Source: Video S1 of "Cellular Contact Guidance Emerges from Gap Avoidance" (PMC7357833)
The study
The authors print parallel lines of fibronectin, separated by non-adhesive gaps blocked with Pluronic F-127, on flat PDMS-coated glass. They seed human myofibroblasts (from saphenous vein) sparsely and ask how line width and spacing influence cell shape, orientation and adhesions, combining imaging with computer simulations.

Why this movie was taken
It is the live-imaging example, on lines 20 µm wide with 20 µm gaps. Red is rhodamine fibronectin (adhesive lines); the dark stripes are the gaps. Magenta marks focal adhesions (talin-GFP, shown in false colour). Cells were also given SiR-actin for the actin cytoskeleton; the caption does not mention green, so whether green shows actin is unsure. Single panel, confocal, 20x objective. Imaging began about 90 min after seeding. The printed clock runs from 0 to 1200 min, about 15 min per frame. No scale bar; one line plus one gap is nominally 40 µm.

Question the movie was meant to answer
How do a cell's outline, protrusions and adhesions behave over time relative to the adhesive lines and the gaps?

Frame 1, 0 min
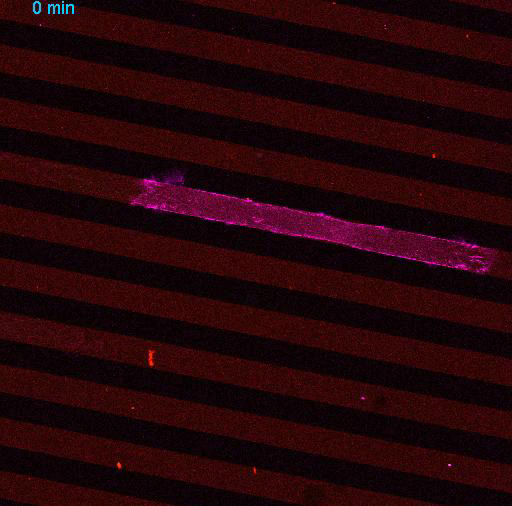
A myofibroblast grips its substrate through integrins that bind fibronectin. Talin links those integrins to actin, and actomyosin tension helps young adhesions mature into larger focal adhesions, so talin-GFP reports where the cell holds on. Fibronectin is offered here only on 20 µm lines; Pluronic in the gaps should block protein adsorption and deny integrins a ligand. Actin-driven protrusions can still extend over a gap, but in other patterned-substrate work they generally retract unless they reach ligand. The experiment asks whether this cell stays on one line or bridges to the next.

About 90 min after seeding, the cell has already spread and polarised along a single line. It fills the line's width and stretches roughly 280 µm, judged from the 40 µm repeat. Talin is concentrated along both long edges, where the cell meets the adhesive border, and in short streaks at both ends, which suggests that the edges and tips carry much of the traction. Near one end, a faint, ruffled protrusion reaches partway into the neighbouring gap without bright talin streaks, so it is probably a weakly attached or unattached lamellipodium probing for ligand. One frame cannot show whether it is advancing or retracting, nor which end, if either, leads.

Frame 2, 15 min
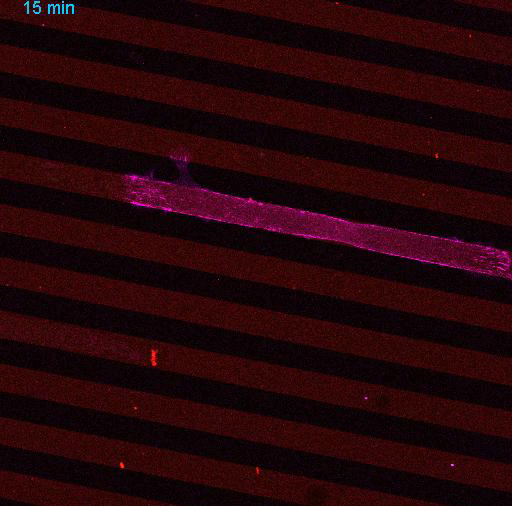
The myofibroblast has bridged the gap: the protrusion that was probing at 0 min has reached the neighbouring fibronectin line and is beginning to grip it. Over the gap it is a narrow stalk with inward-curving sides and only diffuse talin, but on the line its tip fans out and talin forms short streaks pointing across the gap. Integrins at the tip have probably bound fibronectin and recruited talin, while the stalk stays unattached and cortical tension draws its free edges inward. This supports the earlier reading of a lamellipodium searching for ligand. The streaks are faint, so these are probably young adhesions, and whether they will hold is not yet clear.

The cell is also lengthening at both ends, by roughly 12 µm at the end near the bridge and at least 10 µm at the other, which now meets the field border. Talin streaks lie mostly along the line at both tips, suggesting opposed traction along the cell's axis, so neither end clearly leads.

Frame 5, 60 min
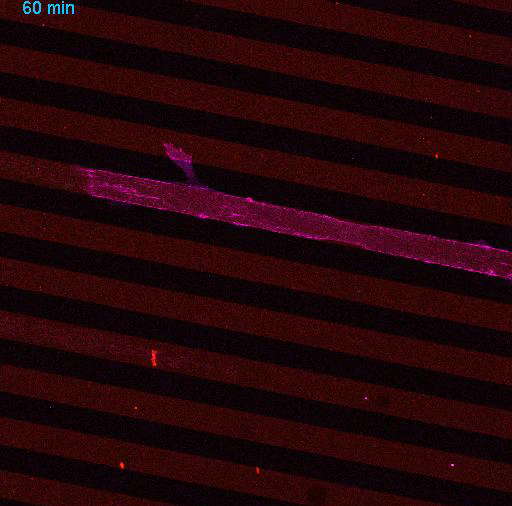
The myofibroblast keeps lengthening along its own line while holding the bridge. The end near the bridge advances steadily by about 35 µm in 45 min, or roughly 0.8 µm/min. The opposite tip has passed the field border, so the cell spans at least 330 µm and is stretching rather than simply migrating. At the visible tip the corner on the bridge side leads slightly, while talin streaks aligned with the line lie behind the front, as expected if actin polymerisation pushes outward and new adhesions secure each advance.

The bridge stays nearly fixed as the tip moves ahead, which suggests that its foot is anchored. The foot has widened along the neighbouring line from about 13 to 24 µm, reaches about halfway across it, and its talin is brighter, supporting adhesion strengthening, while the stalk remains diffuse and narrow, probably under tension. A small projection nearer the tip, still within the gap at 15 min, has vanished, consistent with retraction without ligand.

On another line, a very dim signal extends along fibronectin, possibly a second, weakly expressing cell.

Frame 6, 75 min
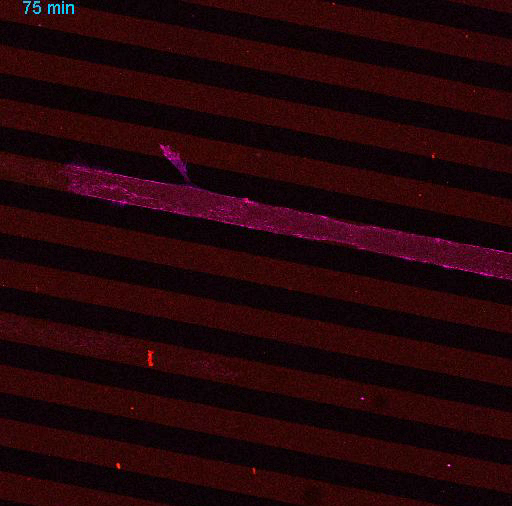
The myofibroblast keeps extending along its own line, but its bridge is now thinning. After correcting for a small shift of the whole field, the visible tip has advanced by about 5 µm on the bridge side and 9 µm on the other, somewhat slower than before. The lagging corner has partly caught up, so the front again spans the line, with aligned talin streaks behind it.

The bridge's foot still reaches a similar distance across the neighbouring line, but it has narrowed, mainly on the side away from the advancing tip, and the stalk is almost a thread at its base. The foot has probably lost some adhesions while those left hold against contractile tension. This weakens my earlier suggestion that the foot was strengthening: bright talin does not guarantee lasting attachment.

Elsewhere, one talin-rich spot on the cell's edge has faded and another has brightened nearer the tip beside a short projection into the gap, so edge contacts appear to turn over within 15 min.

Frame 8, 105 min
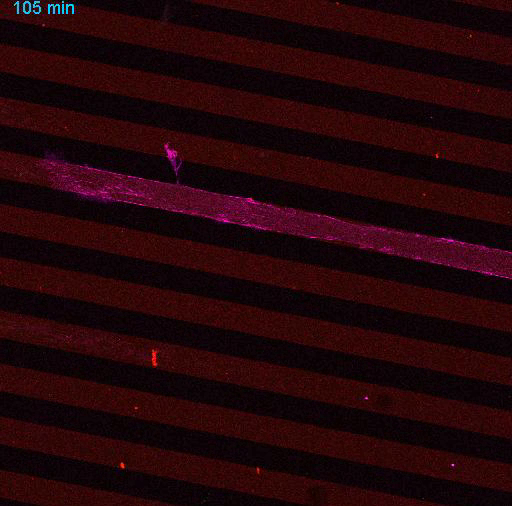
The bridge is collapsing while the myofibroblast goes on extending along its own line. The foot's far end stays put on the neighbouring fibronectin, so some adhesion still holds, but the fan has shrunk to a bright clump with a split, thread-like stalk. Its brightness may simply be talin crowded into less membrane. The stalk's base has slid about 12 µm along the cell edge toward the advancing tip, leaving the bridge shorter and more nearly perpendicular to the lines. A taut strand would settle onto this shorter path, which supports tension, although cortical flow in the cell could also carry the base.

The tip has advanced about 20 µm in 30 min, close to its earlier rate. Its front is now diffuse, with talin streaks behind it and faint ruffles spilling over both gaps, probably lamellipodia without firm attachment. Small edge projections farther back appeared and shrank within 15 min, so most probes of the gap fail quickly.

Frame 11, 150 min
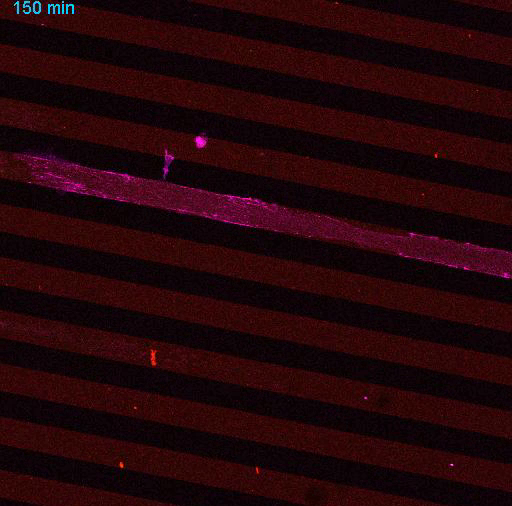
The myofibroblast is slowly losing its bridge and drawing in part of its flank, while its visible tip still extends along the line. The foot's outer end has slipped about 4 µm back toward the fibronectin border and now holds by a small fork, with much of the remaining talin clumped over the gap. The stalk's base slid another 10 µm or so toward the tip, mostly by 135 min, then nearly stopped once the bridge was roughly perpendicular, as expected of a taut strand reaching its shortest path. That favours tension over cortical flow.

The tip gained only about 15–20 µm in 45 min, slower than before, with aligned talin streaks still forming behind a ruffled front. Farther back, a slight narrowing present since the start has become a clear waist: both edges leave the borders and the width falls from about 16 to 12 µm in this interval. Talin spots mark where the contour returns outward. Contractility is probably bowing edges that lost adhesions between anchored points.

A rounded, talin-bright body appears abruptly on the neighbouring line, possibly a cell fragment that settled there; its origin is not visible.

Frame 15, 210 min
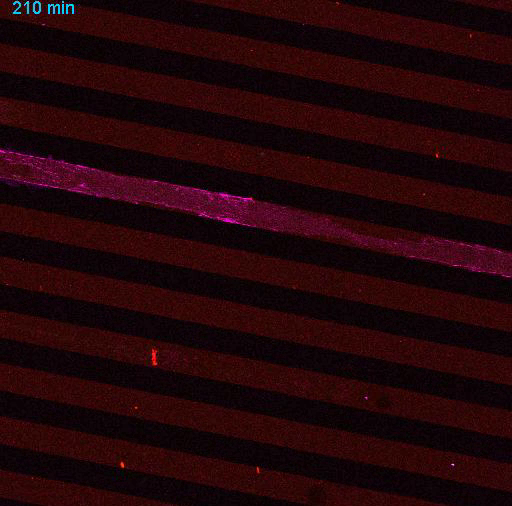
The myofibroblast has lost its bridge and now holds only its own fibronectin line within view. The foot had retreated to about the fibronectin border by 165 min. By 180 min only a talin-rich stub with a short spike remained on the cell's edge, and it was then absorbed. Slow slipping followed by quick recoil suggests that the last adhesions gave way under tension, supporting the taut-strand reading.

Near the advancing tip, another diffuse protrusion crossed the gap, narrowed toward the neighbouring line, then disappeared from view by 210 min without visible talin streaks. The tip has passed the field border, so the talin-labelled material spans at least 400 µm.

The waist has deepened from about 12 to 7 µm, chiefly on the bridge side. Bright talin streaks line both borders on the tip side of the waist, where adhesions probably resist the contractile pull. Just there, talin across the whole width drops by about a quarter at a straight transverse edge. That could be one cell's end lying over another, or a thicker part of one cell, so a single cell is not assured. The rounded body was gone by 165 min, so it was probably floating debris.

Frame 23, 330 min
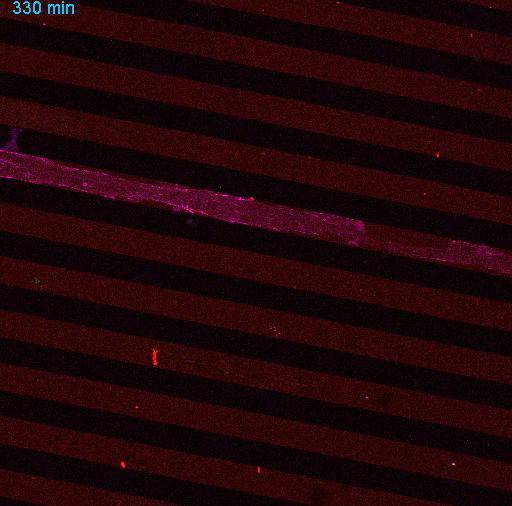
The myofibroblast is respreading over fibronectin its waist had exposed. The waist first narrowed and lengthened; from about 285 min, a broad, blunt front advanced into it, away from the earlier tip, covering about 45 µm in 45 min (roughly 1 µm/min). Fine talin streaks aligned with the line lie behind this front, so actin-driven protrusion secured by new adhesions is more likely than passive elastic widening. Ahead of it, a dim, thin strand hugs one fibronectin border and leads to another broad region.

A complete leading edge in mid-body is unexpected. The straight step in talin brightness at the shoulder also stays put while the front leaves it behind, as overlapping cells could produce. Two or more cells may therefore share this line, though no nuclei or membranes are marked to settle it.

Near the opposite field border, a diffuse protrusion that spread into the gap by 255 min was gone by 270 min. Another reaches the neighbouring line's border at 330 min as a narrow stalk, without clear talin streaks, so firm attachment is not evident.

On that neighbouring line a faint signal enters from about 285 min and advances along fibronectin, probably a weakly labelled cell.

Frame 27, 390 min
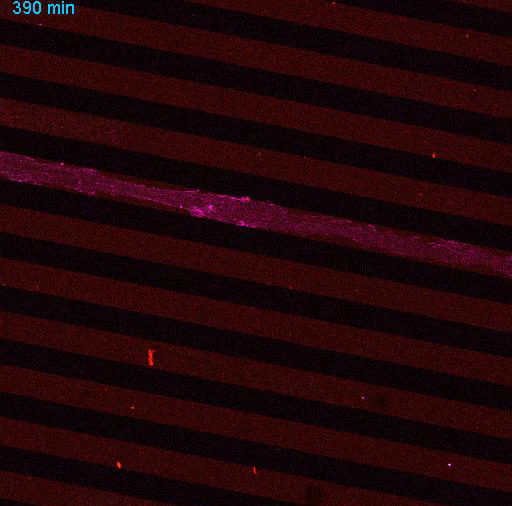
The myofibroblast material gives up much of the width its blunt front had just filled, while a new waist forms on the other side of mid-body. The front slowed to about 13 µm in 30 min, roughly half its earlier rate. By 375 min the thin strand ahead had widened into a band, so the old waist was briefly spanned by broad material, but the edges behind the front were already leaving the borders. By 390 min the filled stretch had narrowed, and the full-width region ended in a shoulder about 65 µm behind where the front had stood at 360 min. Protrusion thus outran lasting attachment, and contraction probably drew the edges back in. Two cells meeting and overlapping could look similar, so the cell count remains unresolved.

On the other side, both edges have also pulled in from the fibronectin. Talin is bright at the shoulder where this new waist broadens, especially beside one gap, and adhesions there probably resist contractile tension, although the clusters shift between frames.

The diffuse stalk near the opposite field border had withdrawn by 345 min and reappeared only as a stub at 360 min, consistent with failed anchorage. The faint cell on the neighbouring line keeps advancing.

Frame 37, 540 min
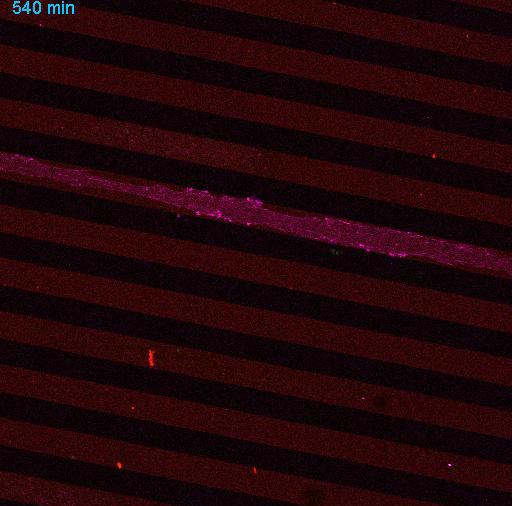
The myofibroblast material refills the old waist with a second front, while the other side of mid-body goes on narrowing. The shoulder left by the first front's withdrawal fell back further, to about 80 µm behind the first front's farthest position, by 405 min, and the stretch ahead thinned to about 11 µm. The shoulder then advanced roughly 45 µm between 405 and 465 min (0.75 µm/min), with talin spots at its leading corners, and had joined the broad region ahead by 495 min. Protrusion, loss and renewed protrusion fit adhesions that must be rebuilt each time; the strand's earlier widening did not last. New talin spots line one border of the refilled stretch, but a shallow inward curve is reopening on the other.

On the far side, the narrowing has reached the field border, exposing fibronectin along both edges. Talin clusters at that shoulder shift but stay near the line's borders, probably anchoring it against contraction. An isolated talin spot persists just off it from 495 min, possibly a remnant of the retracting edge.

The faint cell on the neighbouring line is now fully in view, about 140 µm long and crawling steadily at 0.7 µm/min without visibly entering a gap. No new bridge forms, and the main cell count remains unresolved.

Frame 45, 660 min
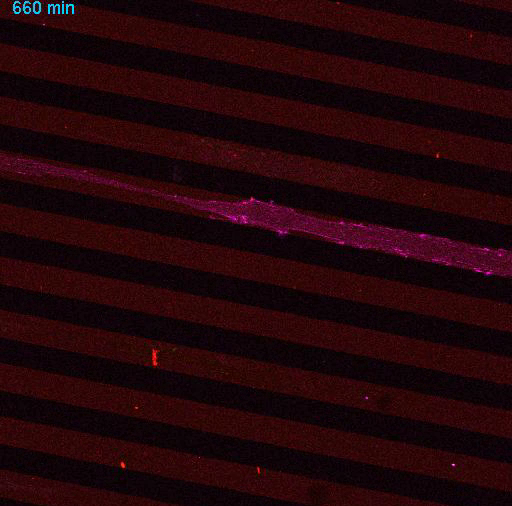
The myofibroblast material is pulling its shoulder along the line, drawing the narrow region behind it into a strand. The shoulder slid roughly 20–35 µm away from the earlier tip, while the connection thinned from about 10 µm to under 5 µm, mostly after 600 min, exposing fibronectin on both sides. By 645 min talin had gathered into a clump and line-aligned streaks at the shoulder, probably adhesions resisting tension. This qualifies my anchoring reading: these contacts slow retraction but evidently turn over or slip. The isolated talin spot was gone by 585 min, consistent with a transient remnant.

Beyond the shoulder, the material still largely fills the line, with talin along both borders. A stretched rear of one cell or two cells separating would look alike, and the strand remains unbroken.

On the neighbouring line the faint cell passes alongside, its front and rear both moving about 0.7 µm/min in the direction the shoulder retracts, still confined to its fibronectin. A very dim shape in the gap between the two lines travels about 100 µm in 90 min, faster than that cell and starting behind it. It is therefore probably drifting debris rather than the cell's protrusion.

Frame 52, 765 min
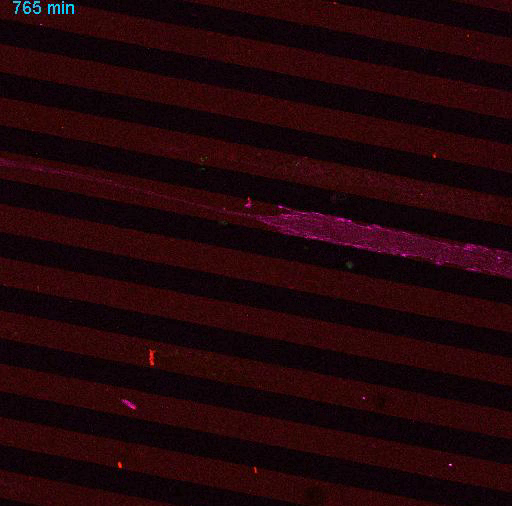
The myofibroblast material is retracting its shoulder along the line, as a trailing rear would, while remaining tethered by a lengthening strand. The shoulder withdrew about 40 µm in 105 min, unevenly. Its corner on the side of the former bridge stayed near a bright fibronectin particle until about 735 min, then lay roughly 20 µm farther back by 750 min. Talin-bound adhesions probably held that corner until tension overcame them; the other border yielded more gradually. At 750 min a faint fringe still reached back to the particle, so the talin-bright spot left there at 765 min is probably a scrap of edge that stayed attached. By then talin streaks fan inward from the shoulder, consistent with traction from remaining contacts.

The strand has dimmed and, with the far material narrowing from about 15 to 5 µm, now stretches at least 200 µm across bare fibronectin. Ligand alone therefore does not keep the cell spread. It still looks continuous, so a long tail and two separating cells remain possible.

The faint cell on the neighbouring line crawls on past it. The dim shape in the gap kept moving, and small bodies in another gap moved the same way without talin streaks, supporting drifting debris.

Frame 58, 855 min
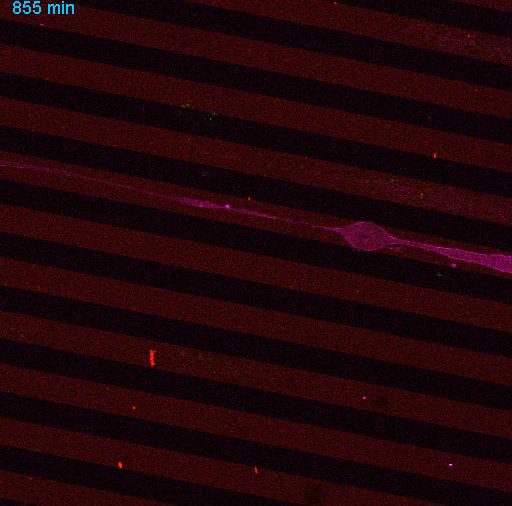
The myofibroblast abruptly gives up most of its grip: after briefly respreading, its body contracts into a compact swelling between a thin strand and a thicker, tapering arm. From 765 to 825 min the shoulder put out ruffled lobes with talin streaks, advancing about 20 µm toward the strand, which corrects my "trailing rear" reading. By 840 min both edges had pulled off the fibronectin borders, and by 855 min the swelling was smooth-edged, about 45 × 23 µm, without clear talin streaks.

Adhesion loss along most of the visible body within 15 min probably let contractility gather the cytoplasm, perhaps around the nucleus. Mitotic rounding, which in other cells begins with focal-adhesion disassembly but leaves retraction fibres (PMC9106588), is also possible; only later division would support it.

The former lobes became a talin-rich clump by 840 min, and similar material lay about 35 µm farther along the strand by 855 min, suggesting tension from the far end too. A thread still joins it to the swelling.

The faint cell on the neighbouring line is leaving the field. On a more distant line another faint cell enters at about 810 min and crawls the opposite way, so direction is not imposed by the pattern.

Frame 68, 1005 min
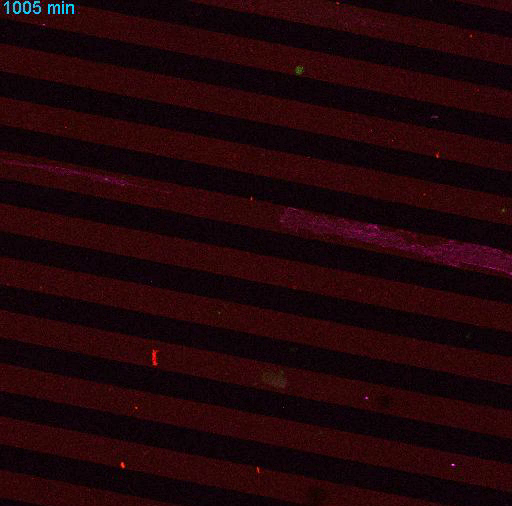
The myofibroblast has divided. At 870 min its body was a smooth, bright-rimmed ball about 30 × 25 µm that bulged slightly past both fibronectin borders; at 885 min a central constriction split it into two similar lobes along the line, as an actomyosin furrow cutting across would. Mitotic rounding thus explains the lost grip at 855 min better than failed adhesion, although chromosomes are not labelled. Dividing cells on lines usually align the spindle with their former long axis; retraction fibres (PMC4910015) or cell-intrinsic cortical signals (PMC7521479) could do so.

The clump on the strand raced about 85 µm away from the ball between 855 and 885 min and merged with the far material, while the opposite arm recoiled to the field border. Both persisted apart from the ball, so other cells probably already shared this line.

Respreading was quick: ruffled edges by 900 min, and material far along the line both ways by 930 min, with talin streaks, so adhesion was renewed. Patches extending toward the old strand from 930 min were gone by 1005 min, leaving a blunt end and about 110 µm of bare fibronectin.

Elsewhere, one faint cell leaves the field while the other crosses oppositely at about 1 µm/min. On a third line a faint, granular neighbour's spread signal vanishes as a compact textured body appears nearby at 975 min, probably that cell contracting.

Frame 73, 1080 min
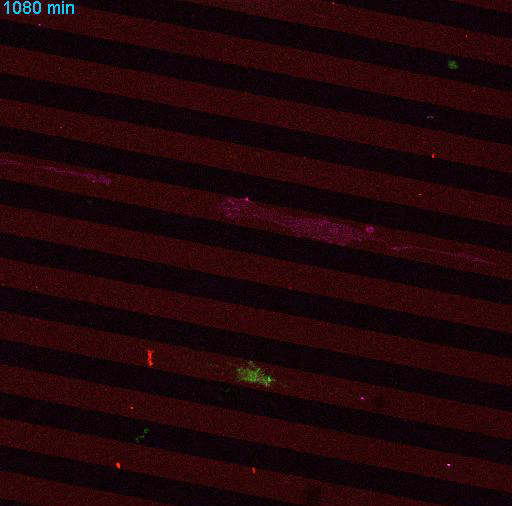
The two daughter myofibroblasts are pulling apart along their shared fibronectin line, which supports division. A waist between them at 1020 min became a thin link by 1035 min and lengthened through 1050 min. By 1065 min the daughter at the field border had left view, leaving a strand ending in a small talin clump that was gone by 1080 min. Opposed crawling probably stretched the link until it broke or its last adhesions slipped; the moment of separation was not captured.

The remaining daughter advances toward the old strand by about 45 µm (0.6 µm/min) while its rear narrows and withdraws, so it is migrating rather than only lengthening. From 1050 min a talin spot stays at the fibronectin particle as the front passes, possibly a local adhesion. A rounded, bleb-like body stays put on its rear border. The far material slips back about 14 µm, so the bare stretch narrows only from about 110 to 80 µm.

On another line, the textured body, which shifted by tens of µm between frames until about 1020 min, settles in one place and brightens strongly in the unassigned channel. It has not respread, so it is probably a rounded, perhaps damaged, cell.

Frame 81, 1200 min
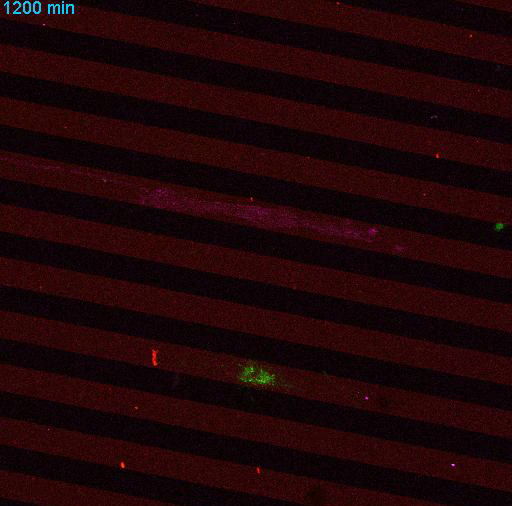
The remaining daughter myofibroblast crawls on along its fibronectin line and reels in its tail. The front gains about 65 µm in 120 min (0.55 µm/min), close to its earlier pace, so actin-driven protrusion with adhesion renewal probably continues. The tail end retracts about 70 µm, mostly before 1125 min, pauses between 1140 and 1155 min, then slips again. Its thin strand thickens and merges into the rear, leaving a small talin clump behind, as expected if contraction releases adhesions in steps.

The front cuts the bare stretch to roughly 20–30 µm, while the far material dims and thins in place. A faint thread may join them, but contact is uncertain. Talin at the fibronectin particle fades by 1125 min, consistent with a transient adhesion. Overall talin dims, possibly from bleaching, so faint streaks need not mean weaker grip. No bridge forms.

The textured body stays on its line, about 25 µm across, with a ring around a dark centre at 1125 min and fine processes along the fibronectin. Those features fit a cell, probably the dim neighbour whose signal vanished when the body appeared. It stays compact and bright in the unassigned channel, so whether it is recovering or dying is open.

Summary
Integrins bind the fibronectin lines, talin couples them to actin, and protrusion and contraction continually test those attachments. At 0 min myofibroblast material, perhaps one cell, was already aligned along one line. By 15 min it had bridged a gap, but the foot shrank from 75 min and recoiled by 180 min while the tip kept advancing at up to about 0.8 µm/min. A mid-body waist deepened steadily from about 20 µm wide at 0 min to 7 µm by 180 min. A blunt front refilled part of it between 285 and 360 min, drew back by 405 min, and a second front filled it by 495 min. Another waist thinned into a strand by 660 min.

At 840–855 min the body let go, formed a ball at 870 min, furrowed at 885 min and respread by 930 min: a division. Talin-bearing material on either side stayed separate from the ball, so several cells probably shared the line. The daughters separated by about 1065 min; one crawled along the line at about 0.55 µm/min to 1200 min, retracting its tail in steps.

Two fainter cells crawled along other lines in opposite directions, at about 0.7 and 1 µm/min.

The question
The movie answers this partly. The lines confine and align cells: well-spread edges follow the fibronectin borders (0, 105 min), although contraction often pulls them inside, leaving ligand bare (390, 765, 1200 min). The best-tracked faint cell crossed most of the field (285–1005 min) without visibly entering a gap. Protrusions lengthen along the line and also probe gaps. Most gap probes withdrew without clear talin streaks; one gained a foothold on the next line at 15 min and lost it by 180 min. Talin streaks gather along borders, behind advancing fronts and at shoulders, mostly parallel to the line, and turn over within 15–30 min.

The limits are one brightly labelled line of cells, one line geometry, uncertain cell number, cropped ends and late dimming of talin.

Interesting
1. A cell divided along its line (840–1065 min), keeping thin talin-bearing threads at first. Retained attachments may orient the spindle (PMC4910015), but cell-intrinsic cues could suffice on such lines (PMC7521479). I am confident of division, not of the mechanism. Imaging labelled chromatin and membrane, then severing the threads by laser, would test this.

2. The bridge failed although it reached fibronectin and its foot was bright in talin. Clumped talin may reflect crowded membrane rather than strong grip, with tension breaking the last adhesions. In endothelial cells, bridging smaller gaps needs adhesions strong enough to oppose membrane tension (PMC7511357). I am confident of the slip and recoil, moderately of the cause. Traction imaging, vinculin labelling and mild myosin inhibition could test whether bridges last longer under lower tension.

3. A leading edge appeared in mid-body, filled a waist, lost most of that ground and advanced again (285–495 min). A straight step in talin brightness nearby, and the separate bodies seen at division, make overlapping cells more likely than local reactivation of Rac in one cell, but neither is shown. Mosaic membrane labels, nuclear markers and a Rac sensor would separate these.

